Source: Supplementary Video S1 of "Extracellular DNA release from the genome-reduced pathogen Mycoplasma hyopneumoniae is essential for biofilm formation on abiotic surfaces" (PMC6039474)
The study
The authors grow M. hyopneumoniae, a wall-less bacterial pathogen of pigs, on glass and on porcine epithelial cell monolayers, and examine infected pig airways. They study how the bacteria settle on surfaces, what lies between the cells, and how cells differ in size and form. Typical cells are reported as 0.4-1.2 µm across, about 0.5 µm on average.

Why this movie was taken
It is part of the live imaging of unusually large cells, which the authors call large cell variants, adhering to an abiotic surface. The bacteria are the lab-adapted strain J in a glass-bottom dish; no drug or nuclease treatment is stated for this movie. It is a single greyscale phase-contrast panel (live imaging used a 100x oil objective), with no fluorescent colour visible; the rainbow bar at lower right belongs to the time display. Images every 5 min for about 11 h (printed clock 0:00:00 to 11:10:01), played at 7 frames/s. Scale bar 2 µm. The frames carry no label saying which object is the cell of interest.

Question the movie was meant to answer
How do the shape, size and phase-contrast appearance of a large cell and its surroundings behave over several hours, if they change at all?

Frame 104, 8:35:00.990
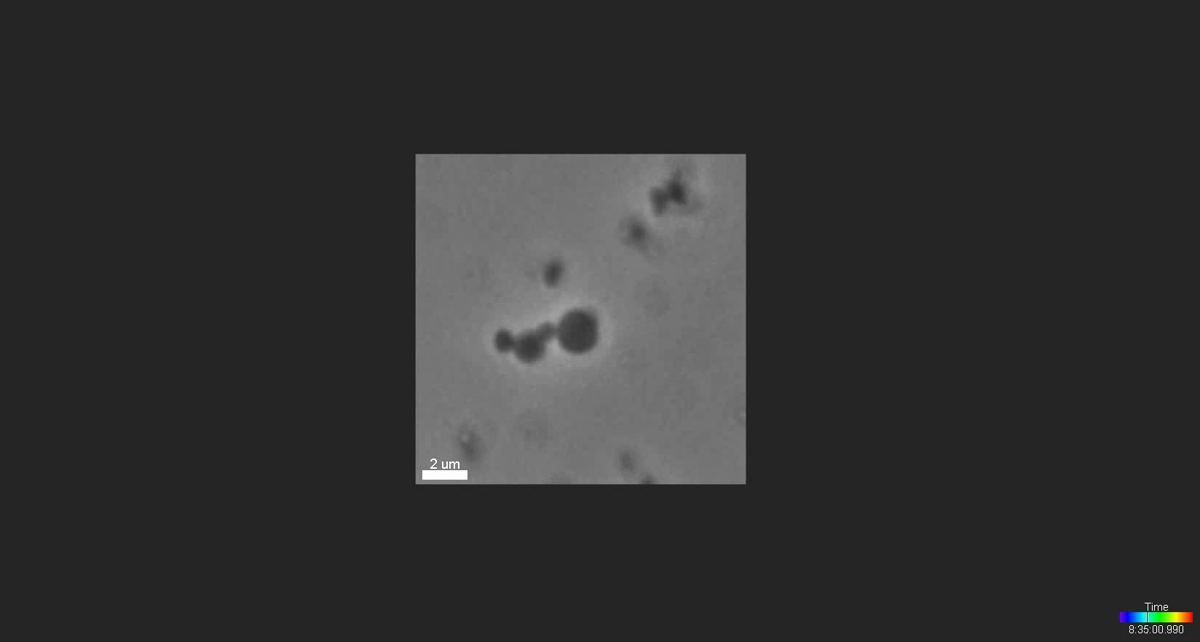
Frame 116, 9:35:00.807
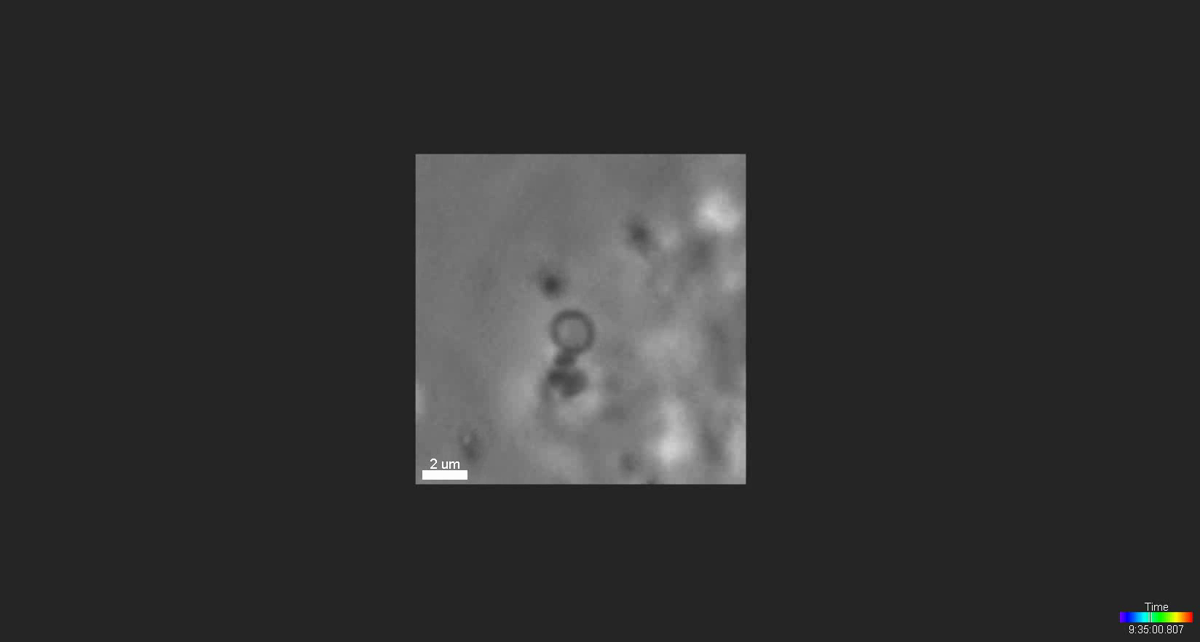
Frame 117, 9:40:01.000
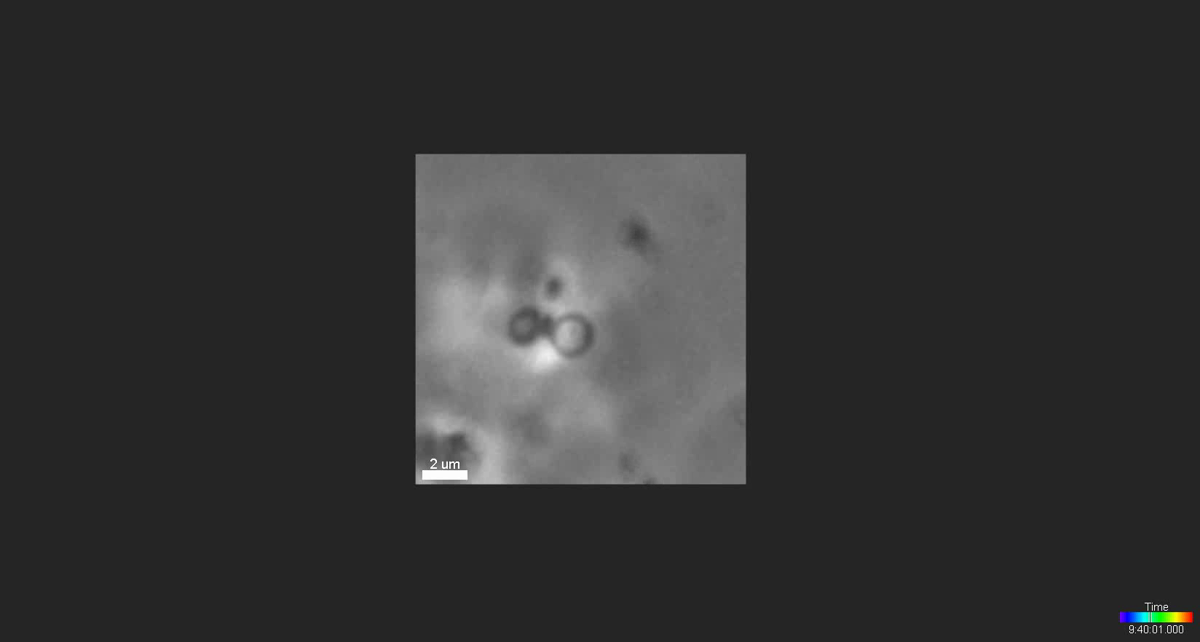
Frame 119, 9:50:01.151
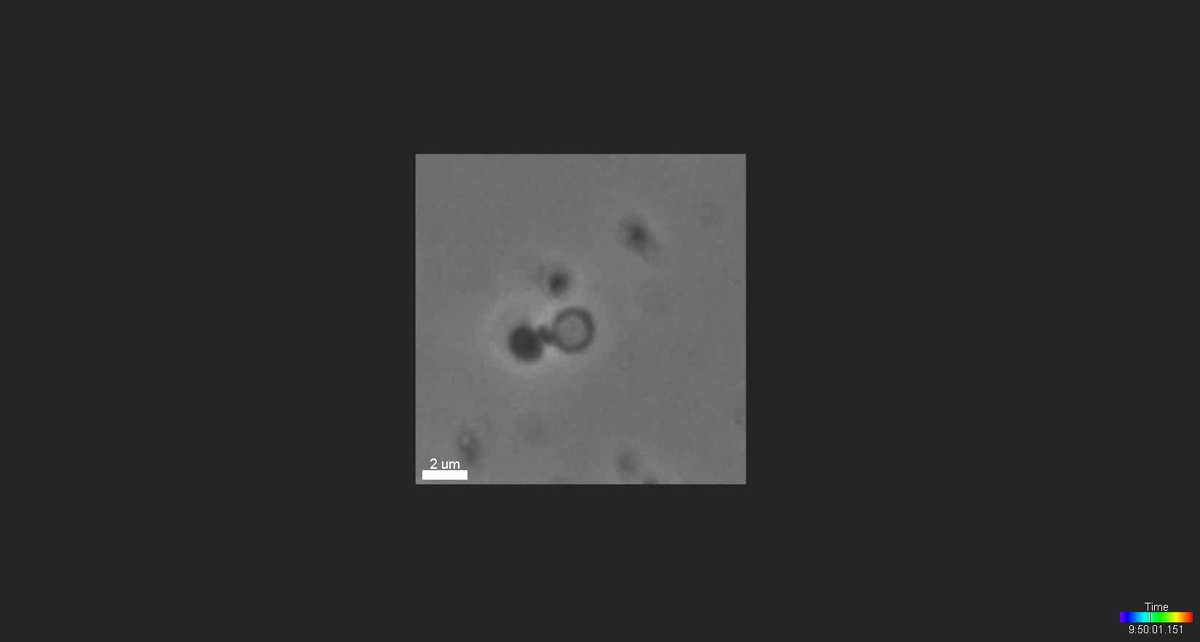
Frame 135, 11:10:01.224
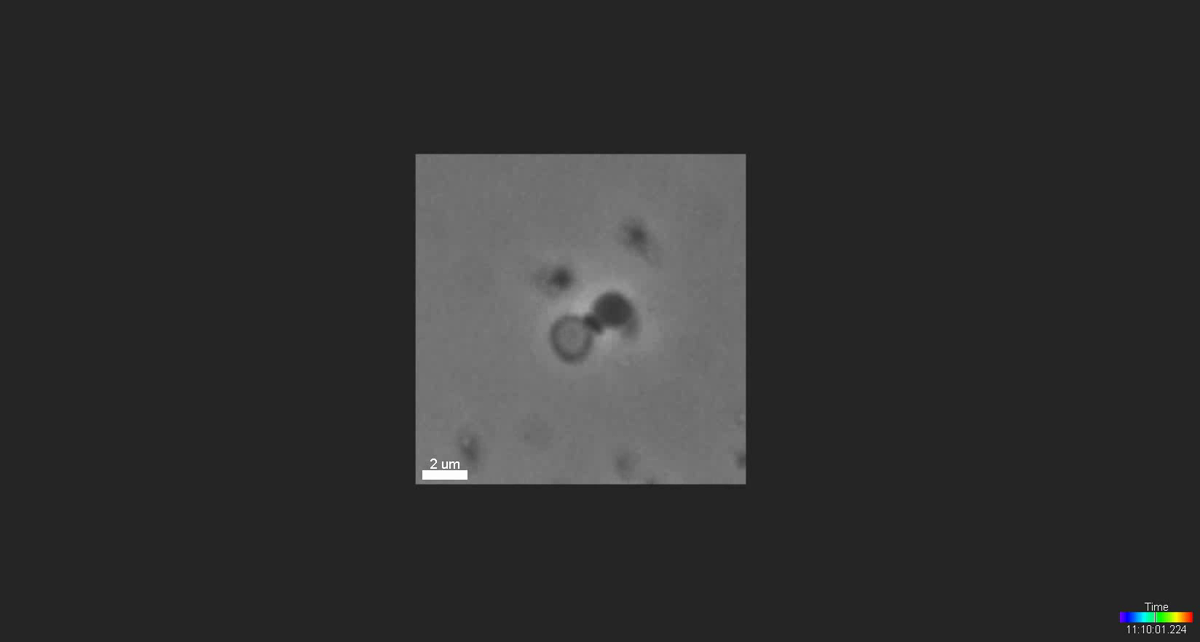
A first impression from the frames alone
Linked neighbours stay dense for over two hours beside an emptied unit. The knob touching the ring and the outer unit remain phase-dark until the end although the largest unit lost its contents. If the beads had shared cytoplasm through open necks, a leak should have drained or paled them. So either the constrictions were sealed (complete division without separation), or the beads were always separate adhering cells. Known work shows that beads of other wall-less bacteria can share cytoplasm, so a seal here would be a real difference. The images show no septum or molecule.

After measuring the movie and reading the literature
Beads stay full when attached giant cell empties
In the one chain filmed, a giant wall-less bacterium slowly lost its dense contents while the two units next to it in the chain stayed dense for more than two hours, which suggests, but does not show, that the narrow joints between them were already closed.

The deciding tests, which are reporter exchange, puncture of one bead, or sections through the necks, cannot be made from this movie. What follows concerns one chain and one emptying event.

Mycoplasma hyopneumoniae has no wall. Its unusually large cells deform, pinch into beads and can turn into pale ghosts. The first reader noted that beads attached to such a cell stayed dark after it emptied and asked whether the joints were closed.

The observation holds for 2 of 2 linked units followed. The large unit's centre goes from -54 to -10 in four frames and then to near zero, while the outer unit stays between -53 and -60 to the end. The knob, re-measured along the axis of the chain after an unreliable first attempt, is never paler after the leak than before it. One contrary frame, 117, is passing debris. An empty body of either size should look far paler, according to a rough shell model. The chain swings about the ring without parting from it.

The reader's second option, strangers stuck together, fits poorly for the core chain: one round body constricts to a doublet and the knob is pinched from the neck of the middle bead. Closed but unseparated daughters are therefore the better reading. It is an inference. The necks are unresolved, either of two joints may be the barrier, and closure may have come with the leak. Darkness saturates with thickness, so partial loss would be missed.

Some evidence limits the claim. Neither other movie gives a clean repeat: in S2 the neighbours are only loosely attached, and S3 has no lasting ring. In S2 two touching bodies become one, so contacts are not necessarily permanent barriers. In Figure 6A/D a bud disappears when its large cell becomes a ghost, for reasons the stills cannot tell. A bud in S1 had mostly gone before the leak and is uninformative.

The source paper reports ghosts, daughter cells and a septum-like structure, states that cells under 1 µm were never seen to lyse, and shows dark bodies beside ghosts. I found no discussion there of shared cytoplasm. The nearest study opened, on Listeria L-forms, shows exchange through linking tubes in some cases; internal daughters are also known to survive their mother's collapse. What is left as new is the measured retention in one mycoplasma chain, a new example of a familiar outcome rather than a species difference.

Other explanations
1. Necks open until the leak and closed or plugged as it began: about 15%. For: wall-less membranes remodel easily, with 5 min sampling and saturating contrast. Against: no dip in either unit at frames 106-109, though a partial dip would be missed.
2. Still continuous through a very narrow or blocked tube: about 12%. No image evidence for or against.
3. Always separate cells held by adhesion: about 8%. Against for the core chain: constriction is seen. It remains open for the tip beads, since other cells drift past the chain at frame 58.
4. Ring is a vacuole or focus effect rather than a leak: about 5%. Against: neighbours in the same frames keep their contrast, and the paper shows another ghost taking up the membrane-impermeant dye TOTO-1 (Fig. 6G-J). TOTO-1 was not shown for this cell.
5. Display or lighting artefact: rejected, since ring and outer unit diverge within the same frames.

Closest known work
Nearest: PMC5123018 (Listeria L-forms, opened): beads linked by membrane tubes, with bleaching showing GFP exchange 'in some cases'. Same chain geometry; differs in organism, direct assay, and no ghosting neighbour. Since exchange was not universal, a closed junction in one mycoplasma chain is not a demonstrated species difference.
PMC6039474 (source, opened): same movie and transition; lacks the linked-neighbour time course and compartment argument.
PMC3368840 (Listeria L-forms, opened): daughter vesicles stay intact when the mother collapses; those daughters are internal.
PMC10963365 (Gram-positive protoplasts, opened in passages): tethered dumbbells and strings of beads that later separate, plus spontaneous lysis; no linked-neighbour retention test in the passages read.
PMC8475190 (M. genitalium division genes, opened in passages): cells stuck in cytokinesis; no such test in the passages read.
Left as new: a measured time course, in one M. hyopneumoniae chain, of two linked units staying dense as the large unit empties.

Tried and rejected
Frame 117 as a second ghost: rejected, shared brightening by debris.
Low knob values at frames 118-120 and 135 in a check as real paling: rejected after re-measuring along the axis.
Blur making an empty knob look dark: disfavoured by the scaled shell model (rough fit).
Knob darkening as uptake of leaked material: not supported, since most of the early step precedes paling (frame 105) and a later one (122 on) goes with reorientation.
Fusion of tip beads with the outer unit at frames 115-118: not accepted, since tip-like bumps reappear at 122-129.
Free-side bud of the large unit as a counterexample in S1: it reads -33 to -38 at frames 98-102 but is already -15 to -10 at 104-105, before the leak, so it does not test the claim.
Searches for a closer mycoplasma study found none; they cover titles and abstracts only.

